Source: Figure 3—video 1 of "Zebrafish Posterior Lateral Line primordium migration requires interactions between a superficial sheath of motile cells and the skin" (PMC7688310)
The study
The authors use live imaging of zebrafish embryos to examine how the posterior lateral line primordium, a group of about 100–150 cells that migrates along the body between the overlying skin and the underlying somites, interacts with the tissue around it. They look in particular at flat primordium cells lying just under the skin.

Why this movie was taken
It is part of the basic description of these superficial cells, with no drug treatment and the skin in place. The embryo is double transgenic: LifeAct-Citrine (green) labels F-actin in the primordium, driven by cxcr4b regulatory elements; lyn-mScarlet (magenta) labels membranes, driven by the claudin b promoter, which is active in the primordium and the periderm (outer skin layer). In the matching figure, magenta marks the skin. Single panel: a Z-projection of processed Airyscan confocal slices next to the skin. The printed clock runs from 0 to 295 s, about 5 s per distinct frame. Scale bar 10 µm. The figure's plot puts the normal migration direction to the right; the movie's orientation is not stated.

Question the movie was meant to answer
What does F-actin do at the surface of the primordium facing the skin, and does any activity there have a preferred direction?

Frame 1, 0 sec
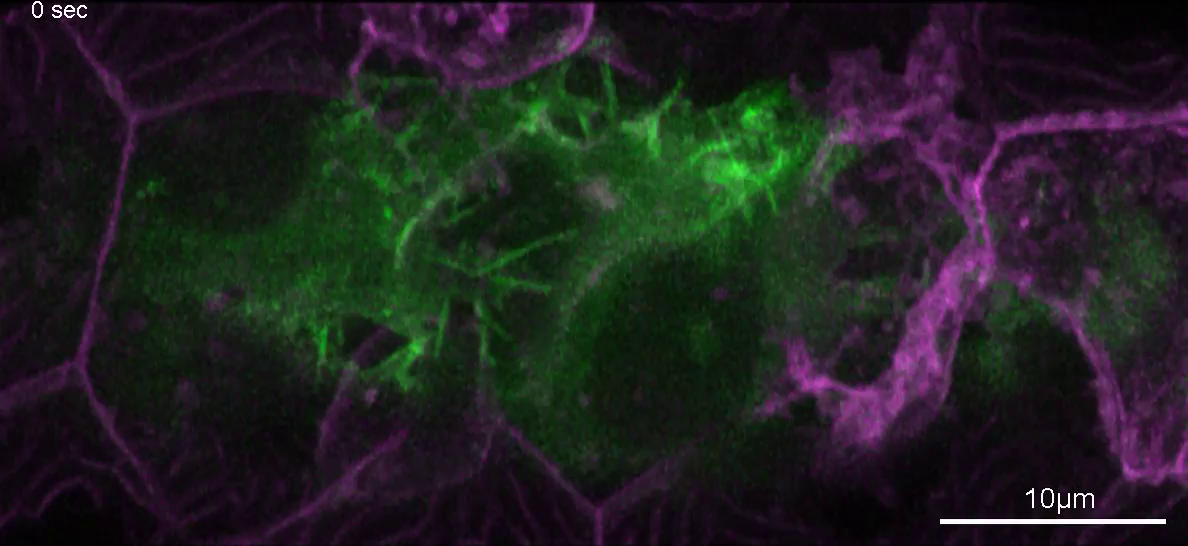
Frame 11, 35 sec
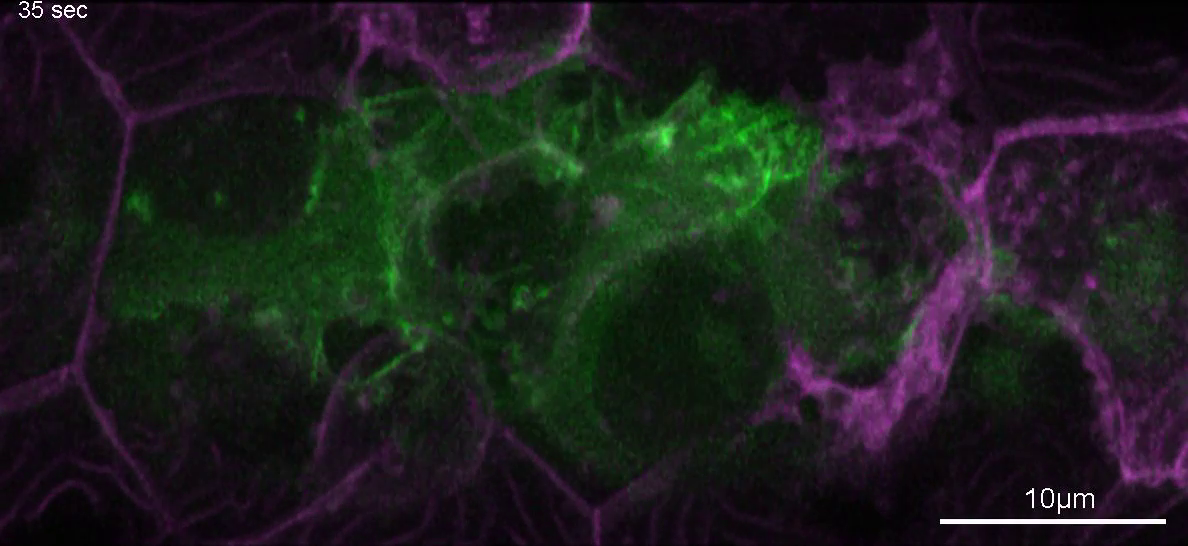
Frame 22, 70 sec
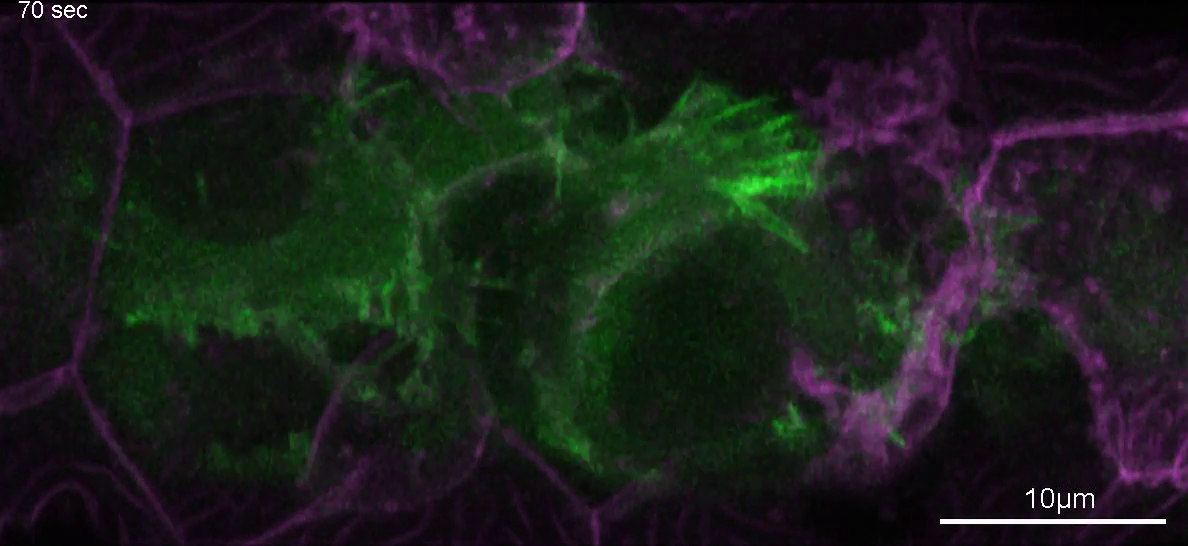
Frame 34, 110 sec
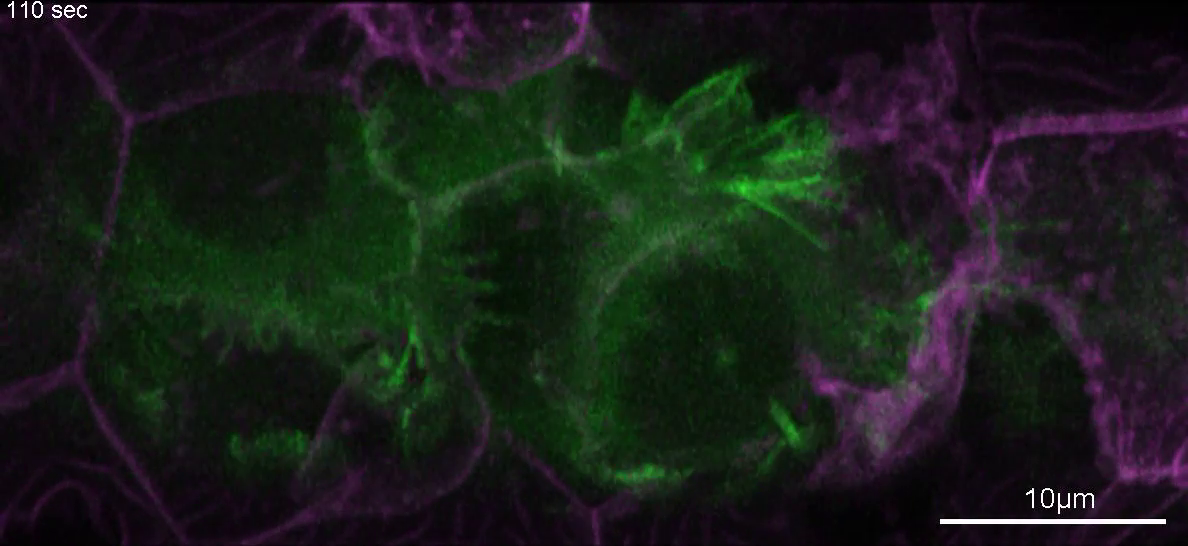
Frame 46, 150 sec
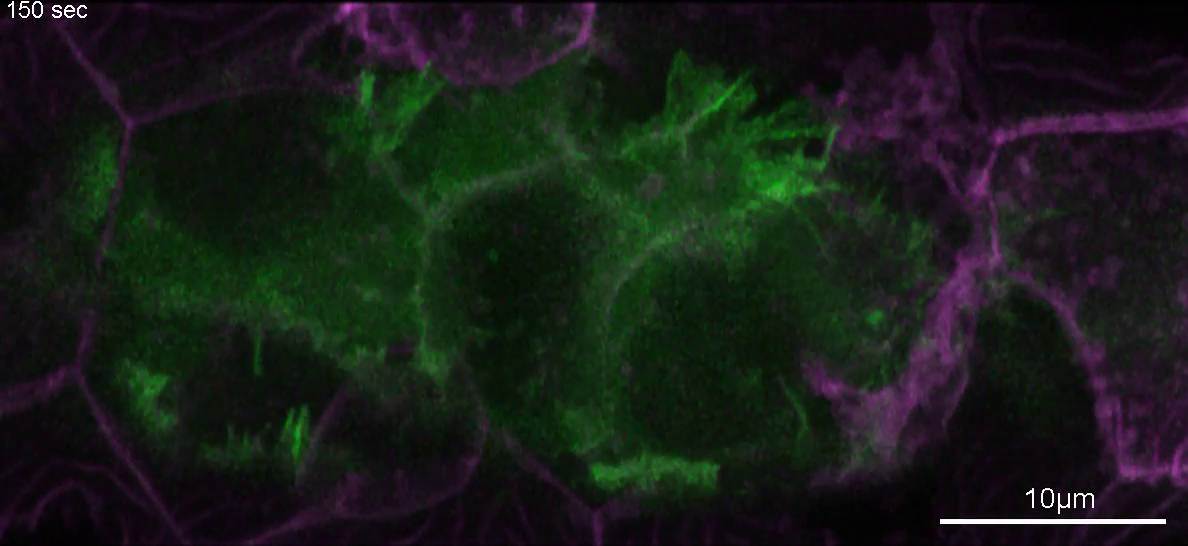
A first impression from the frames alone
The fan's front creeps up to a line that keeps reappearing in one place under the skin, then jumps past it. Seen: at 0-40 s a short line carrying membrane and some F-actin lies just ahead of the fan, separate from the fan's mesh. The 'bridge' bundle at 140-165 s and the fainter line at about 185-205 s appear at nearly the same place relative to the still skin. Meanwhile the fan repeatedly refills and splits behind it, with its tips gaining only slowly. At about 285-295 s the lower band extends by just over 1 µm and passes the site. The notes treat the bridge and the later line as parts of the fan and do not link them to the early line. Inference: a fixed skin feature (fold, junctional edge or adhesive patch) may hold up, anchor or template the front, so advance would be stop-and-go. Alternatively the line is the edge of another primordium cell, or the coincidence is chance.

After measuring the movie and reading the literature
Cell front halts at a fading membrane line
In one cell front of one zebrafish lateral line primordium, part of the actin-rich edge under the skin stayed for about three minutes close to a faint membrane line and moved on at about the time the line faded, but one event cannot show that the line held it back.

The primordium migrates beneath the skin using flat superficial cells with broad, actin-rich fronts. The first reader proposed that one front repeatedly meets a line fixed in the skin, waits, and jumps past. The tests needed to show cause (skin and a single cell in different colours, adhesion reporters, many fronts) cannot be run on these movies, and the comparison I could run gave no clear repeat. What follows is one front in one cell.

The evidence against the original wording comes first. The line does not keep reappearing: its membrane signal persists, fades and is at noise by about 210 s, and it creeps forward 0.2-0.5 µm. The early line is rich in membrane label, whereas the later bridge has the composition of any other actin bundle. Actin already lay beyond the line at 0-25 s, and the final passage is gradual. The halt is uneven: rows y135-150, where the bridge itself forms, stayed within 0.9 µm for only 70 or 145 s depending on threshold.

What remains is still a measured event. The bridge at 140-165 s forms within about 0.35 µm of the early line, at similar tilt. Front rows y150-165 stayed within 0.9 µm for 215-235 s, compared with 80-95 s in the upper lobe and 48-64 s in six bands of the one isolated cell in Figure 3-video 2. Net speed was about 0.1 µm/min before about 215 s and about 2 µm/min afterwards.

What the line is cannot be settled, because one promoter colours skin and primordium membranes alike. Early F-actin and forward creep favour another cell's edge; continuity with the ragged band favours a skin fold. Whether it stopped the front is open. Renewed advance follows loss of the line's signal, but a front moving over it, faster local fading or a focal change would look the same.

The isolated cell pauses with no line present, so pausing needs no obstacle; an intrinsic pause is my leading single cause. That cell ends beside a skin junction, partly stationary, but the recording stops. A rosette-side membrane crosses the same junction without pausing in the two bands that could be tracked.

The paper passages and figures I examined report direction, length and flow, not pausing at landmarks. Cultured fibroblast fronts pause at adhesion sites. This is at most a single, unproven in vivo case of that known kind.

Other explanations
Causes of the pause, summing to about 100% with the obstacle readings in 2 and 3.
1. Intrinsic lamellipodial pause, about 55%. For: 48-64 s stays without a landmark in Figure 3-video 2; the source's own 50 s kymograph shows an edge advancing unevenly; fast retrograde flow averaging 6.5 µm/min. Against: stays of 125-235 s at y150-180 are longer than any in that one cell and than the upper lobe's 80-95 s, and coincide with a visible structure.
2. Contact with another cell's edge, about 20%. For: F-actin on and beside the line early, forward creep. Against: shared membrane colour prevents identification.
3. Skin-fixed barrier, anchor or template (the first reader's), about 10%. For: position, tilt, and continuity with skin-like membrane. Against: it creeps; green lies beyond it at 0-25 s; in Figure 3-video 2 a rosette-side membrane crosses a static junction without a pause, 1.2-1.3 µm/min before, 2.4-2.5 around the crossing and 1.7-2.1 after in 2 of 3 bands (the third tracker locked onto the junction itself). That membrane is not a fan tip, so this is weak.
4. Artefact or chance coincidence of place, about 15%. Drift and duplicate frames do not make the dwell. Colour crosstalk explains the late red. The patch faded to 0.37 against 0.66 for the junction used to normalise, so the apparent loss time may reflect bleaching or focus.

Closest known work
Nearest opened: PMC4167701 (passages). In spreading fibroblasts the lamellipodium often pauses for long durations at the distal end of a filopodium adhesion, or passes quickly over it. Same: a front with protrusion-retraction cycles pausing at one local site. Differs: cultured cells, integrin label, site made by the cell itself. Left as new: one in vivo instance beside a membrane line of unknown identity, without adhesion evidence.
PMC7688310 (source, opened): skin is needed for superficial lamellipodia; superficial phospho-paxillin is cited; no site-specific pausing found.
PMC13286361 (opened, passages): integrin and laminin mutants of the primordium, whole-tissue stalling; no front-pause measurement in the passages read.
PMC2535565 and PMC7862658 (not opened, search listings only): adhesion and actin flow; contact inhibition.

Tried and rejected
Single-row ridge picking was too noisy and was replaced by averaged line fits. Whole-box correlation to frame 0 gave a false shift of the lower band and was dropped. Low-threshold tracks merge with the neighbouring lamella after about 245 s. Lower-right lamella speed tracks were contaminated by skin and are not used as numbers. One script failed on a library option. Rejected: that the line reappears, and my first wording that the other movie's membrane crosses the junction at unchanged speed; it varied but did not pause.

